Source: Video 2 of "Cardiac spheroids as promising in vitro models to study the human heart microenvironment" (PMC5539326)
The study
The authors co-culture human cardiomyocytes, endothelial cells and cardiac fibroblasts in hanging drops to make three-dimensional cardiac spheroids, compare them with human heart tissue, and use them to test the toxicity of the anti-cancer drug doxorubicin.

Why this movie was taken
It belongs to the basic description of spheroids made from iPSC-derived cells (iCSs). Each iCS combines 6000 iPSC-derived cardiomyocytes, 3000 human coronary artery endothelial cells and 3000 iPSC-derived cardiac fibroblasts (2:1:1) in a 40 µl hanging drop in a 96-well hanging drop plate. Single transmitted-light (bright-field) view of one iCS in its drop; no fluorescent marker is used, so cell types cannot be told apart. No drug treatment is mentioned for this movie. The age of the culture, frame interval and scale are not stated, and no clock or scale bar is visible in the frames supplied.

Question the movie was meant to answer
What does an iCS look like in hanging drop culture, and does it show any movement or change of shape during the recording; if so, where and with what timing?

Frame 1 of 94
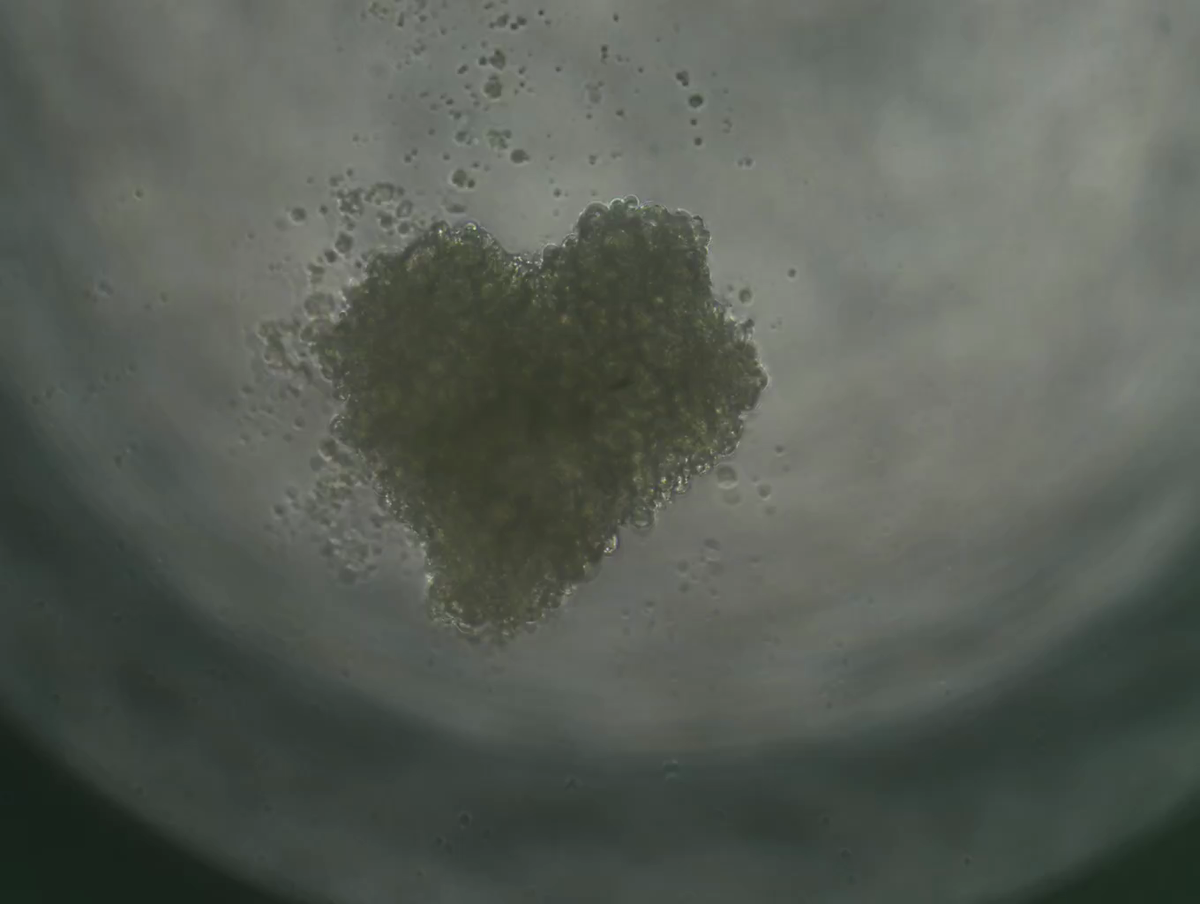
Human cardiomyocytes, coronary endothelial cells and cardiac fibroblasts have gathered here into one cohesive piece of tissue, an iCS, at the bottom of a hanging drop. With no surface to grip, cells in such drops settle together under gravity and bind one another, mainly through cadherins; fibroblasts then add matrix, and cortical tension usually rounds the aggregate. iPSC-derived cardiomyocytes often fire spontaneously, and where gap junctions couple them, calcium-triggered sarcomere shortening can pull a whole spheroid in rhythm. The movie tests whether this aggregate moves or changes shape, and whether any motion is local and slow, as in compaction, or repeated and shared, as in beating.

At present the cells are joined but the tissue has not rounded up: it keeps two lobes with a cleft between them and a tapering opposite end, perhaps because smaller clusters fused incompletely. The mass is thick enough to block most light, particularly in its centre, so opacity there need not mean cell death. Rounded cells bulge along the rim, suggesting a surface not yet smoothed by compaction. Loose round cells and smaller particles lie nearby, probably unincorporated or dying cells and debris. A single frame cannot show whether the tissue contracts, and without markers the three cell types cannot be told apart.

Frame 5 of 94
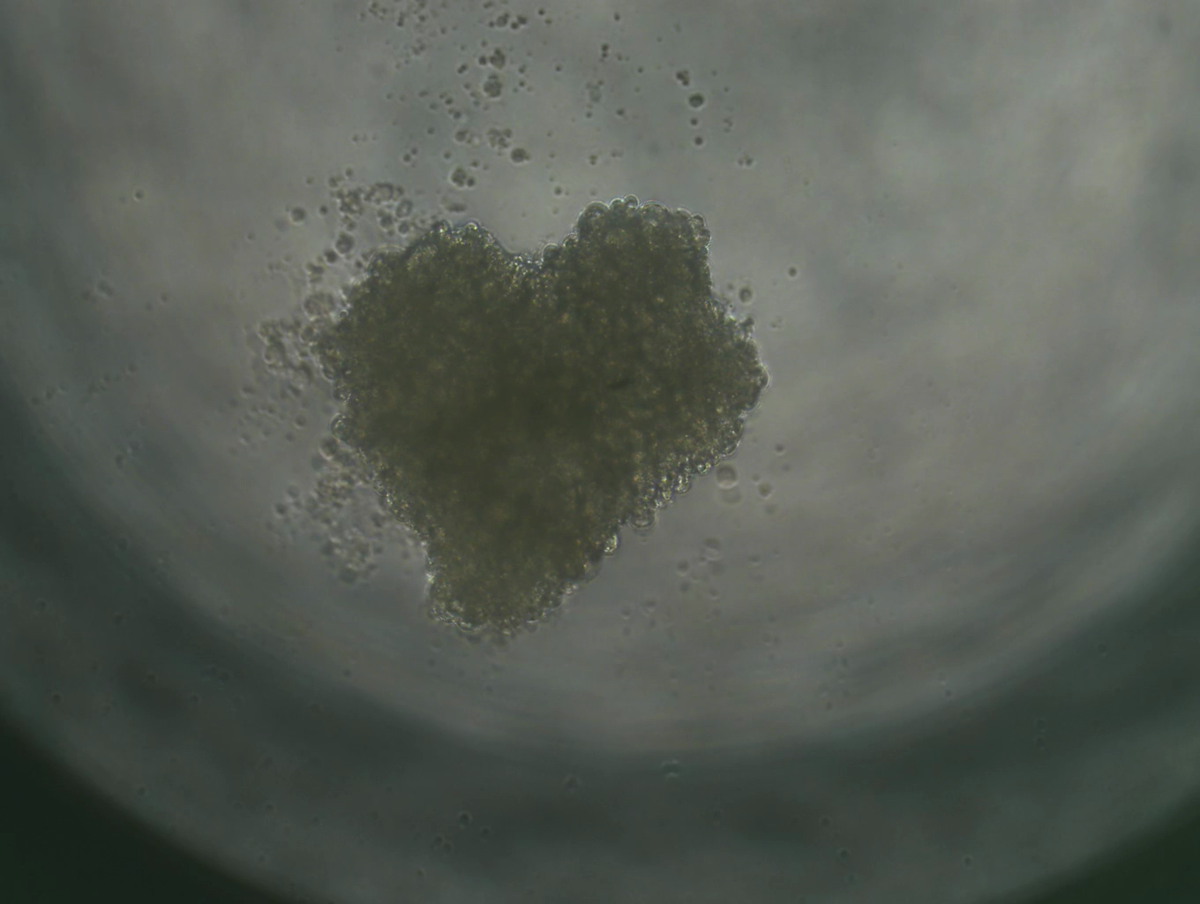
The spheroid holds its shape over these first frames: both lobes, the cleft and the tapering end keep their outline, and the rounded cells on the rim keep their places relative to the loose cells nearby. Tissue and loose cells creep together by a very small amount, as if the whole drop or stage were settling, so the loose cells are a reference for relative movement, not a fixed one. The crisper grain inside the mass comes without a beat-like displacement of its edge, so it is more likely image quality than cell activity.

This stillness fits cardiomyocytes at rest between spontaneous beats, but equally a tissue that is not contracting, or contractions too weak to deform a thick mass in which endothelial cells, fibroblasts and any deposited matrix probably add passive load. Because the frame interval is unknown, so few frames cannot separate these options. Nor do they rule out slow compaction, which in other spheroids typically takes hours to days.

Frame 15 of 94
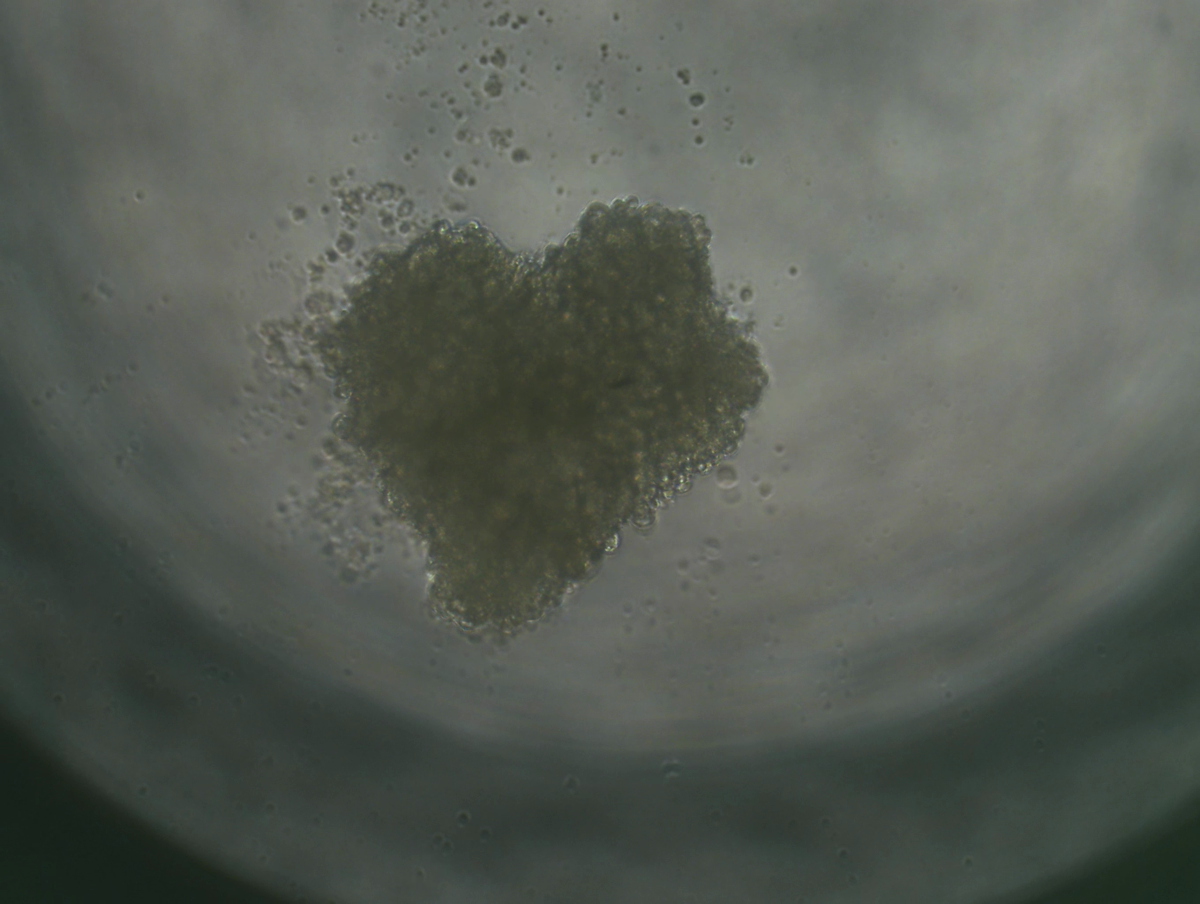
The spheroid rests through most of this interval and then, at frame 15, probably begins to move. Until frame 14 its lobes, cleft and tapering end keep their outline, and rim cells hold their spacing from the loose cells nearby. In the last frame step the tissue widens by a barely resolvable amount, about half a percent, at the right-hand tip and at the side of the left lobe together. Its grain softens through both lobes and around the cleft, while loose cells to the side of the spheroid stay sharp, so the change belongs to the tissue and not to the focus of the whole view.

A sudden start after stillness suits cardiomyocytes beginning a twitch better than compaction, but one small step cannot show that. The earlier stillness does not mean electrical silence: the cardiomyocytes may have been between spontaneous action potentials, or shortening too weakly or with too little coupling to deform the tissue.

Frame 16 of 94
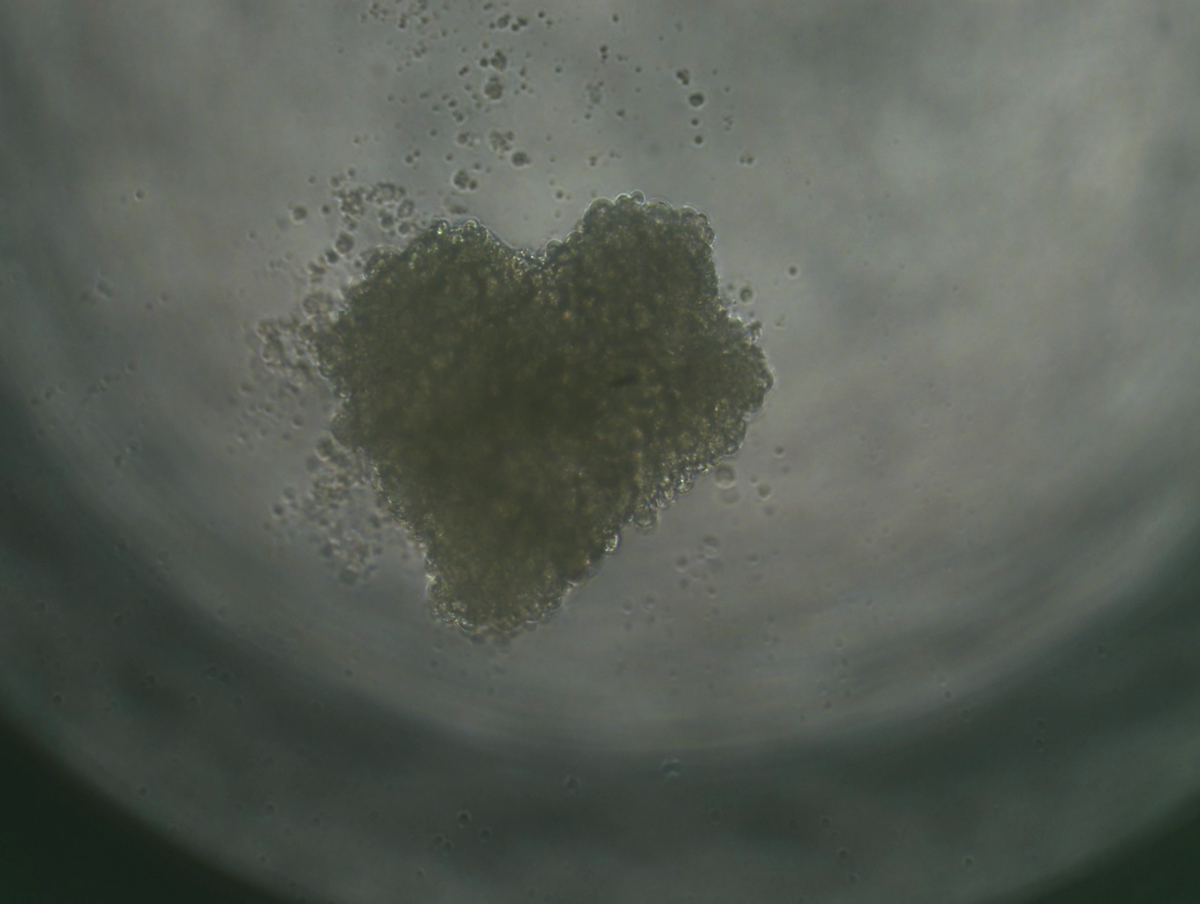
The spheroid makes its first clear movement, probably the mechanical part of a spontaneous beat. Within one frame step it spreads on both sides: the right lobe and right-hand tip shift outward, and the side of the left lobe shifts outward by at least as much, so that since frame 14 the tissue has become about 2.5% wider. The top of the left lobe moves less, and the lower right rim hardly at all. Loose cells beside the left lobe move out with it, while those above the cleft and beyond the lower right rim shift toward the tissue, perhaps carried by displaced medium. Movements in opposite directions rule out drift of the whole drop.

An abrupt, uneven shift suits cardiomyocyte shortening better than slow compaction, and outward motion need not mean relaxation. Tissue keeps its volume, so shortening along the viewing axis, or in some inner region, would flatten the mass and push its sides out; a change of grain across much of it fits movement in depth. Elastic recoil after a contraction is the alternative. Return and repetition are needed to confirm beating.

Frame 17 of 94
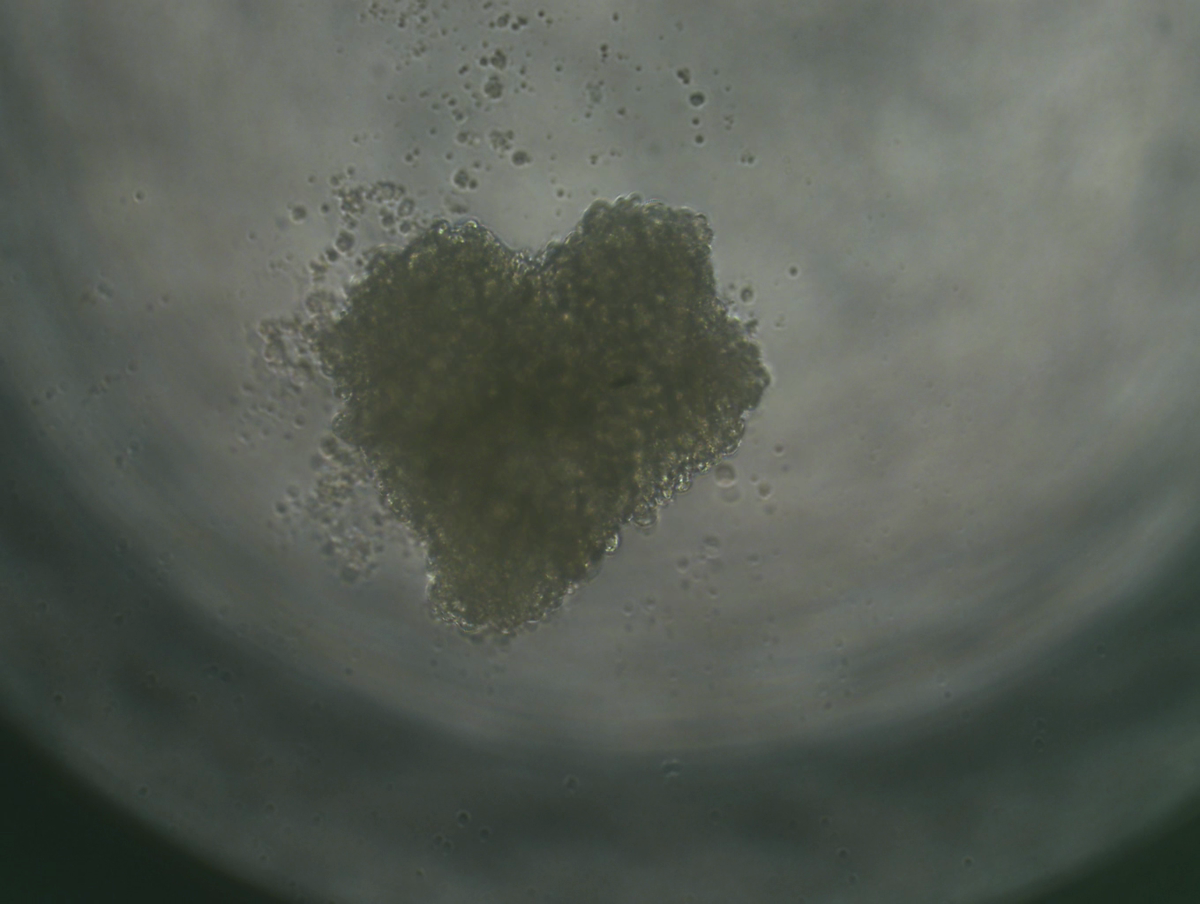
The spheroid reverses its movement on both sides: the right lobe, the right-hand tip and the side of the left lobe all draw back inward within one frame step. The left side retraces about two thirds of its excursion and the top of the right lobe only about two fifths, so recovery is uneven across the tissue. The lower right rim holds nearly still, and the dark inclusion inside the right half moves back only slightly. Loose cells above the cleft lag behind. The tissue is therefore deforming, not drifting or turning as a whole.

A quick outward spread followed by an inward return is hard to explain by compaction, which proceeds in one direction, and strengthens the case for cardiomyocyte contraction. Which phase is the active one stays open. The inward pull could be sarcomere shortening after calcium release, or elastic recoil of matrix and neighbouring cells as calcium is cleared and cross-bridges detach.

Both sides move together, as they would if coupled, but the still rim could be balanced between opposing pulls as easily as non-contracting. One reversal is not yet a rhythm.

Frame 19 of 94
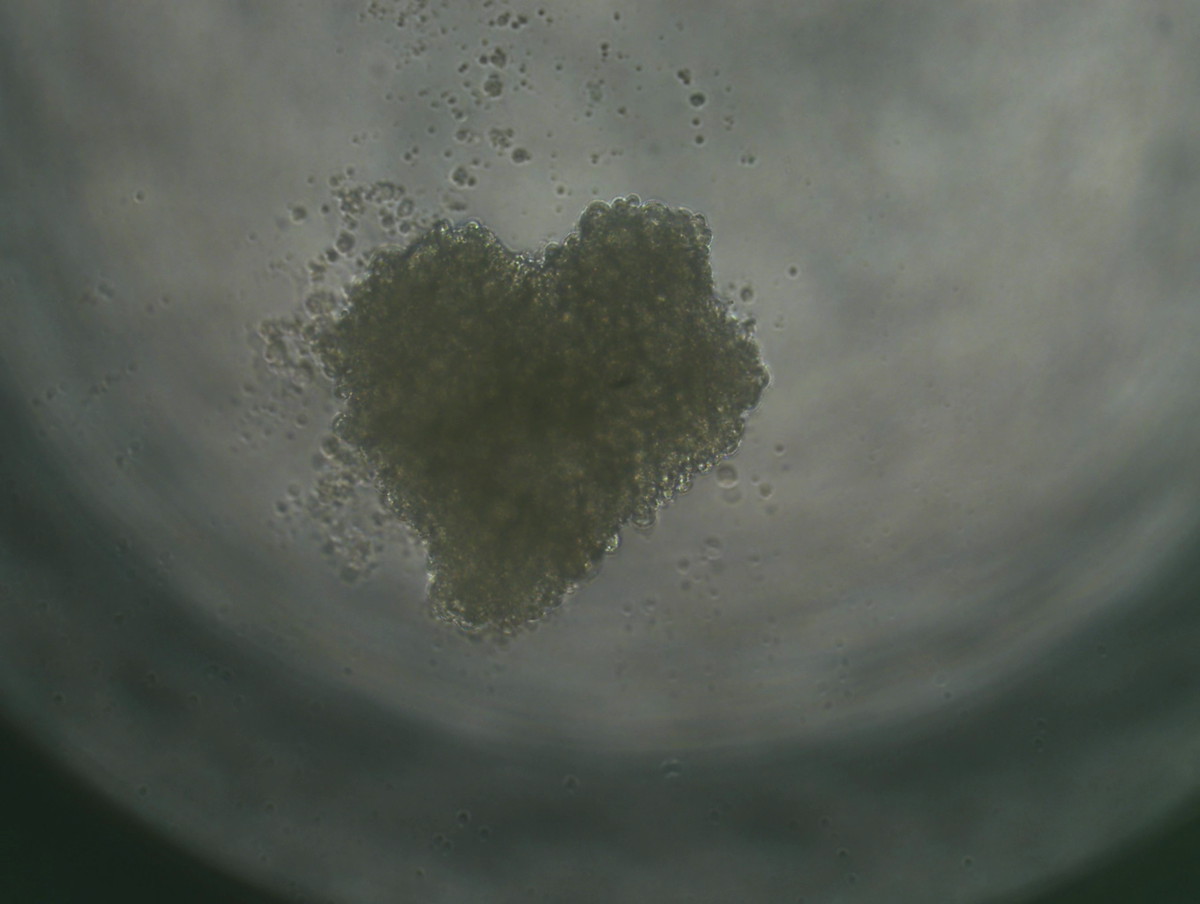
The spheroid completes most of its return, as if a single twitch were ending. In the first frame step the right lobe and right-hand tip draw further inward by a clear amount, catching up with the side of the left lobe, which had recovered more by frame 17. In the second step they nearly stop, about a tenth of the excursion short of the starting width. Rounded cells along the top of the right lobe become more distinct, although nearby loose cells look much the same. That suggests the lobe has slowed or moved in depth, rather than the whole view being refocused.

If this is relaxation, cardiomyocytes are probably pumping calcium back into the sarcoplasmic reticulum through SERCA and out through the sodium-calcium exchanger, so cross-bridges detach and stretched matrix and neighbours restore the shape. The pause could equally be held contraction, because outline alone does not report calcium or force. With no second outward shift yet, one movement cycle is supported, but not a rhythm.

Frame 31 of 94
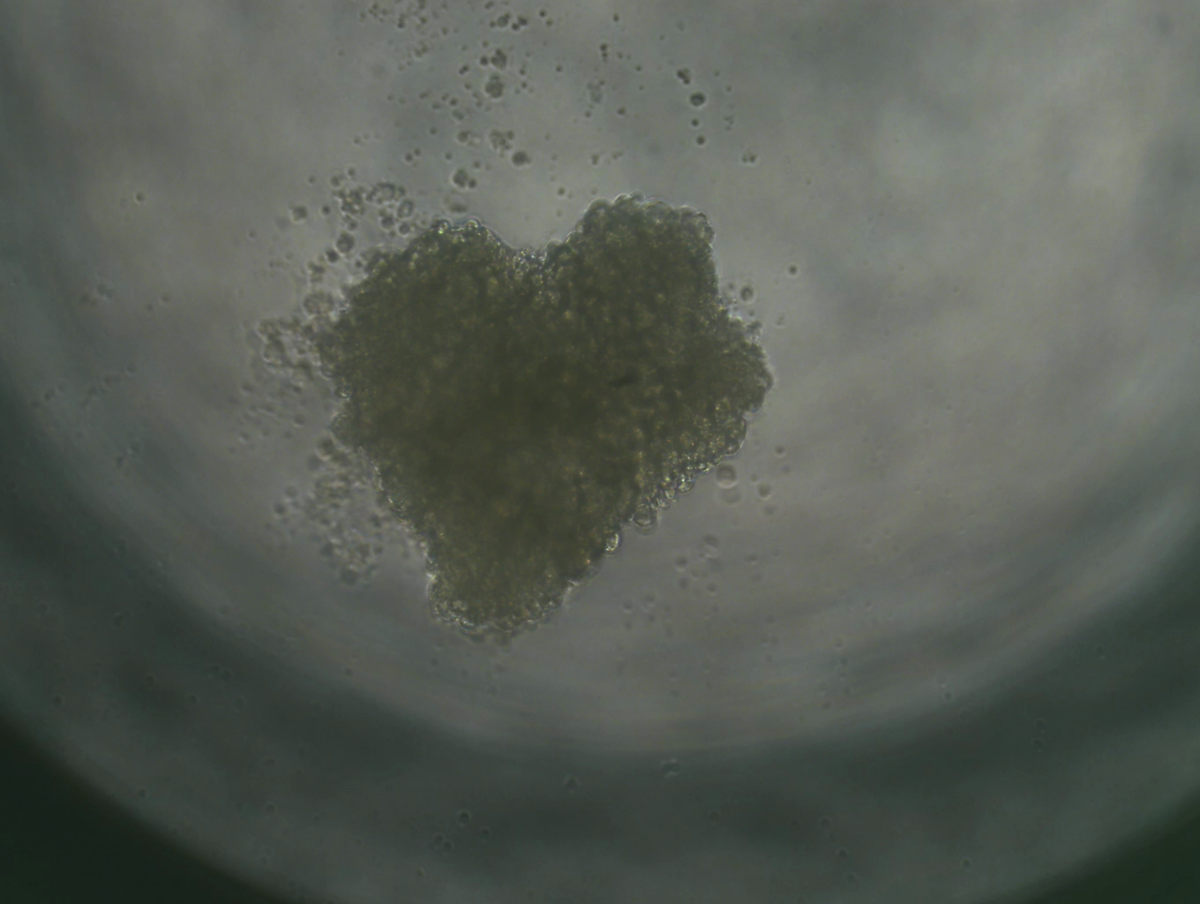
The spheroid spreads outward a second time, so it is probably beating spontaneously. Through most of the interval it only creeps back through the small remainder of the first excursion. Then, in the last frame step, the right lobe, the right-hand tip and the side of the left lobe all move outward again, widening the tissue by about 2%, while the lower right rim barely moves. Loose cells above the cleft and beyond that rim shift toward the tissue. The dark inclusion also shifts a little, and grain softens through both lobes, perhaps because tissue is moving in depth.

The same regions move in the same directions about 14 to 16 frames after the first excursion. Long rest with brief excursions makes the inward shape the likely relaxed state, weakening the idea of held contraction. During that rest, immature cardiomyocytes probably drift toward threshold through pacemaker current and calcium cycling; an action potential then releases calcium and shortens sarcomeres, flattening the tissue so that its sides move out. Two excursions give only one interval, so regularity remains untested, and the pacemaker site is unknown.

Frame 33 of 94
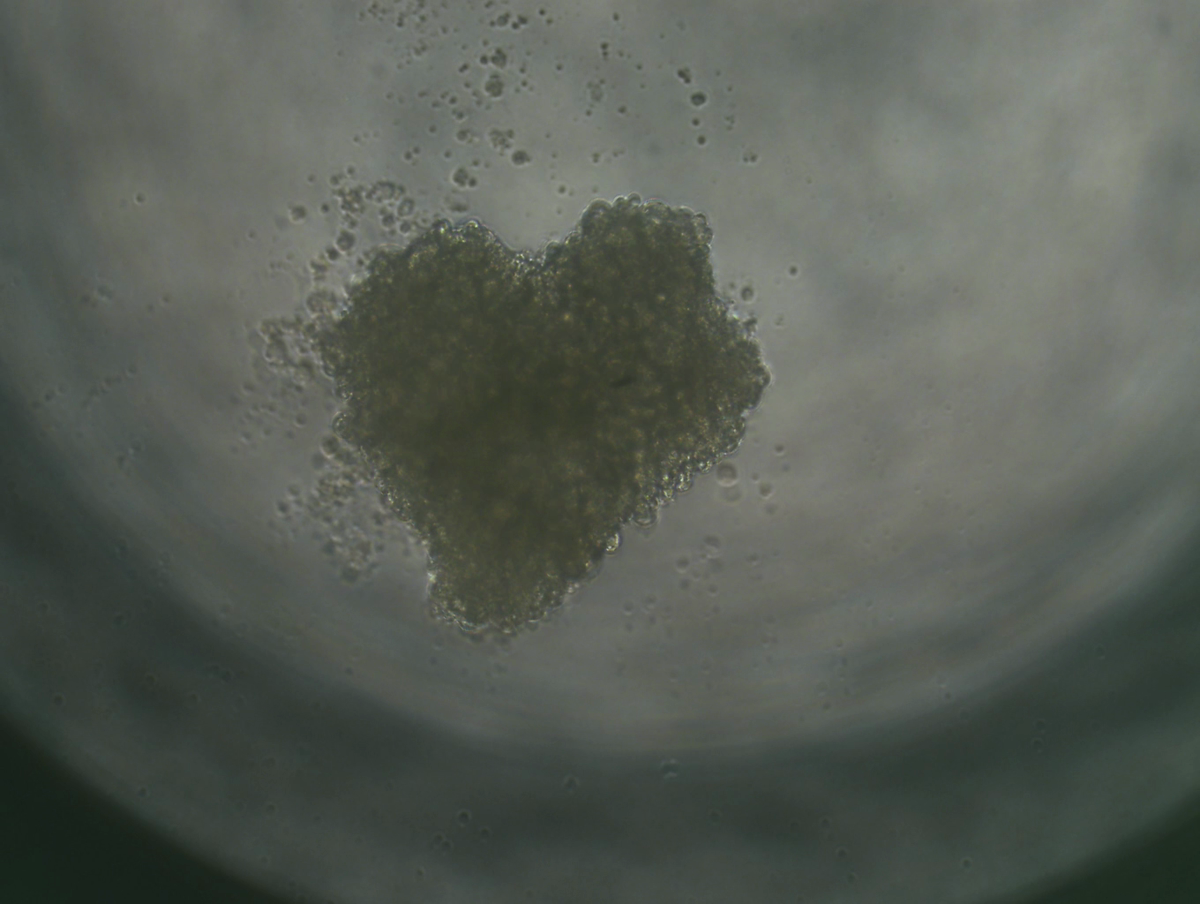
The spheroid relaxes from its second probable beat, completing most of a cycle much like the first. In the first frame step the right lobe moves slightly further out while the side of the left lobe already draws back; in the second, both sides move clearly inward, leaving about a quarter of the added width still to recover. The lower right rim holds nearly still. Rounded cells along the top of the right lobe become more distinct again, as at frame 19, probably because the lobe has also moved back in depth.

Two brief out-and-back cycles with the same pattern, separated by a long rest, favour cardiomyocyte twitching over compaction or an accidental knock. As cytosolic calcium falls, cross-bridges would detach, and stretched matrix and non-muscle cells could restore the resting shape. The left side again recovers before the right lobe. Contraction may end there earlier, or the right lobe may simply be softer and follow later. The repeated pattern does not show that the still rim is uncoupled. There is still only one beat-to-beat interval, so regularity needs a third excursion.

